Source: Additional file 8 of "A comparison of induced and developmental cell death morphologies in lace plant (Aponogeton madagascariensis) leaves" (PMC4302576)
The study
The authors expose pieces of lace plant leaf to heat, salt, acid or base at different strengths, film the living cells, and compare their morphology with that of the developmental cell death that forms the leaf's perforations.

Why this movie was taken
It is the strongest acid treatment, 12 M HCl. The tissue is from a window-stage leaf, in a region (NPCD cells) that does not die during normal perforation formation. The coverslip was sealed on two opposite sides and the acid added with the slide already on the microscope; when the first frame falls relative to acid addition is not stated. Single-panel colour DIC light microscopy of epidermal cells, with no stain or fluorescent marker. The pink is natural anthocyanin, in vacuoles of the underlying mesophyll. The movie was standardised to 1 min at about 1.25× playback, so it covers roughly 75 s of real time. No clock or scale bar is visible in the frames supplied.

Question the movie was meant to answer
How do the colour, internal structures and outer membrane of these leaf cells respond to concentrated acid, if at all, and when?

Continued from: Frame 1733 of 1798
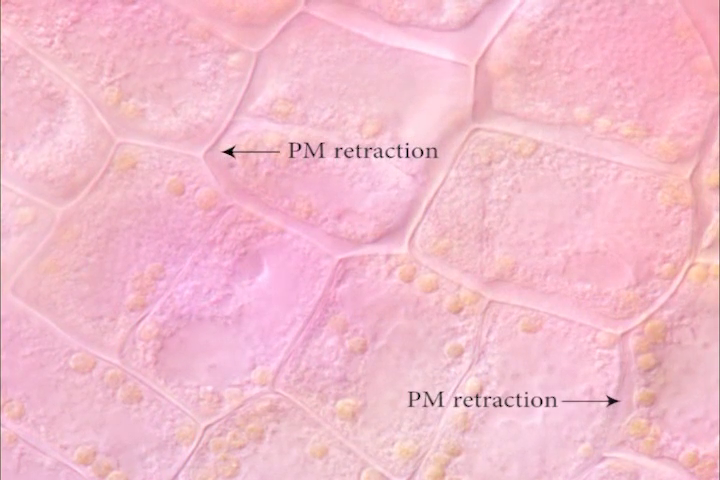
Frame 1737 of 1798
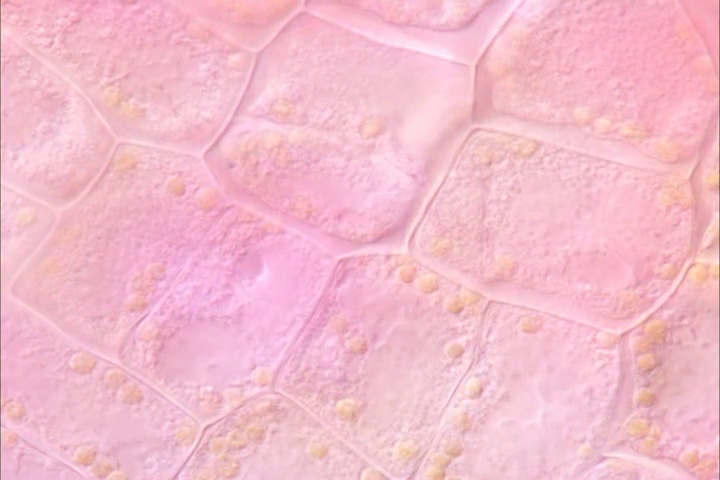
The acid-injured cells do not measurably change in this fraction of a second. The authors have only withdrawn the two plasma-membrane labels, so nothing has re-expanded.

With the label gone, the upper cell's protoplast can be followed more fully. Its granular, plastid-bearing end is rounded, while the wall outside keeps its sharp corner and a smooth space lies between them. The large cell beside it shows the same contrast. This fits a protoplast that has lost turgor and shrunk inside a wall whose cellulose framework is still standing. If the gap is real, acidic solution probably fills it, since plant walls are generally porous to small ions. The smooth bands are broad along some walls and nearly absent along others, so retraction may be uneven, or some bands may be sloping walls.

Mesophyll anthocyanin keeps its redder tint, and the coarse cytoplasm and discrete plastids stay in place, as expected of coagulated contents.

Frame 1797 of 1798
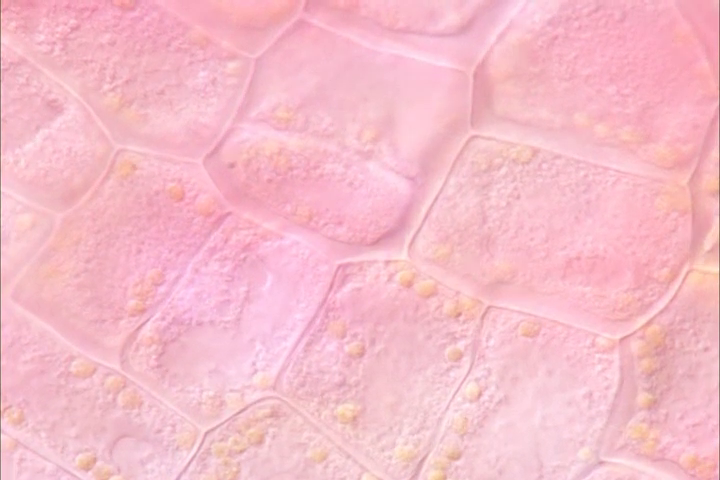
Acid is probably still entering the mesophyll vacuoles as the recording ends at about 75 seconds. Their anthocyanin reddens gradually on the side damaged last, while on the side damaged first the hue has stopped changing, and the last strongly bluish area shrinks to a patch beneath one epidermal cell. Because this patch lags behind its surroundings, the shift is unlikely to be only a uniform illumination change. The vacuoles there may have acidified later, or may hold more pigment.

In the epidermal cell above the patch, the granular mass spreads into previously smoother space beside a curved edge, which fades slowly. A smooth cell farther along the same row also becomes granular. Precipitating protein would explain both, although focus is drifting slightly. The rounded protoplast margins stay back from standing walls without clear further retraction, and many plastids remain discrete.

In the best-followed cells the order was therefore a rounding of the protoplast, then coarse cytoplasm and loss of the tonoplast's order, then reddening of the mesophyll below by a few seconds. All of it came after some 50 seconds of apparent calm; the delay after acid addition is unknown.

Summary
Turgor presses each epidermal cell's thin cytoplasm against its wall around a large vacuole, and the tonoplast separates the two. Below, mesophyll vacuoles hold anthocyanin, which generally reddens in acid. For about 50 s the cells kept this order: pockets stayed bordered, vacuolar granules stayed mobile and pigment was nearly steady. Most apparent changes were focus shifts.

From about 50 to 57 s, protoplast edges probably began to round away from wall corners, first in a partly visible marginal cell and then in the cell with clustered plastids. At about 59 s the cytoplasm of the marginal cell and the wedge-shaped pocket turned coarse within a second, and other cells followed over the next ten seconds or so. Acid was probably precipitating proteins and disrupting tonoplasts. By 66 s the labelled pocket's edge was ragged. Anthocyanin began to redden at about 61 s beneath the first-damaged cells and by 69 s across most of the tissue, so protons probably reached the mesophyll vacuoles. By the end, coarse cytoplasm filled much of many cells, while walls and many plastids kept their outlines. The cells were probably dead, though no viability test was made.

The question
The movie answers it partly. Internal structures respond clearly: ordered pockets at frame 1365 become coarse between 1408 and 1510, and the labelled cell's tonoplast edge fails between 1540 and 1585. Colour shifts from bluish toward paler, redder pink, starting locally near 1475, evident in the first-damaged cells by 1585 and strongest at 1797; pigment is not lost completely. The plasma membrane probably retracts, and well before its label at 1589: an arc across a wall corner is present in the marginal cell by 1285, survives a refocus at 1288, and is clear in the labelled upper cell by 1420 to 1510. Later broadening of the gaps is partly a focus effect on sloping walls, and DIC shows only the protoplast's edge. Nuclear condensation rests mainly on the authors' labels; I could not measure a nucleus shrinking. Without the time of acid addition, the true delay is unknown.

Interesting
1. Cells fail in spatial order. Coarse cytoplasm and then reddening both start at the marginal and wedge-pocket side and reach the opposite corner last; reddening begins over about 62 to 69 s, roughly 1.6 s per cell width, and a simple straight front explains about two-thirds of the spread in timing. Acid arriving from one side fits best, though cuticle permeability or cell resistance may add scatter. I am fairly sure of the order, less of the cause. Filming a pH-sensitive dye in the walls, with acid delivered from opposite sides, would show whether failure follows the acid front.

2. Many plastids remain discrete but look rounder and yellower at the end (frames 1141 and 1797). They could be swelling or fixed, with acid converting chlorophyll to pheophytin. I am moderately sure of the appearance; focus and background colour contribute. Absorption spectra and z-stacks would test this.

3. The last bluish patch lies where the mesophyll was already bluer at frame 1, but also in the late-reddening part of the tissue. More pigment, a higher starting vacuolar pH and later acid arrival may all contribute. I am fairly sure of the location, unsure of the cause. Spectral imaging before and during graded acid, calibrated against extracted anthocyanin, would separate these.

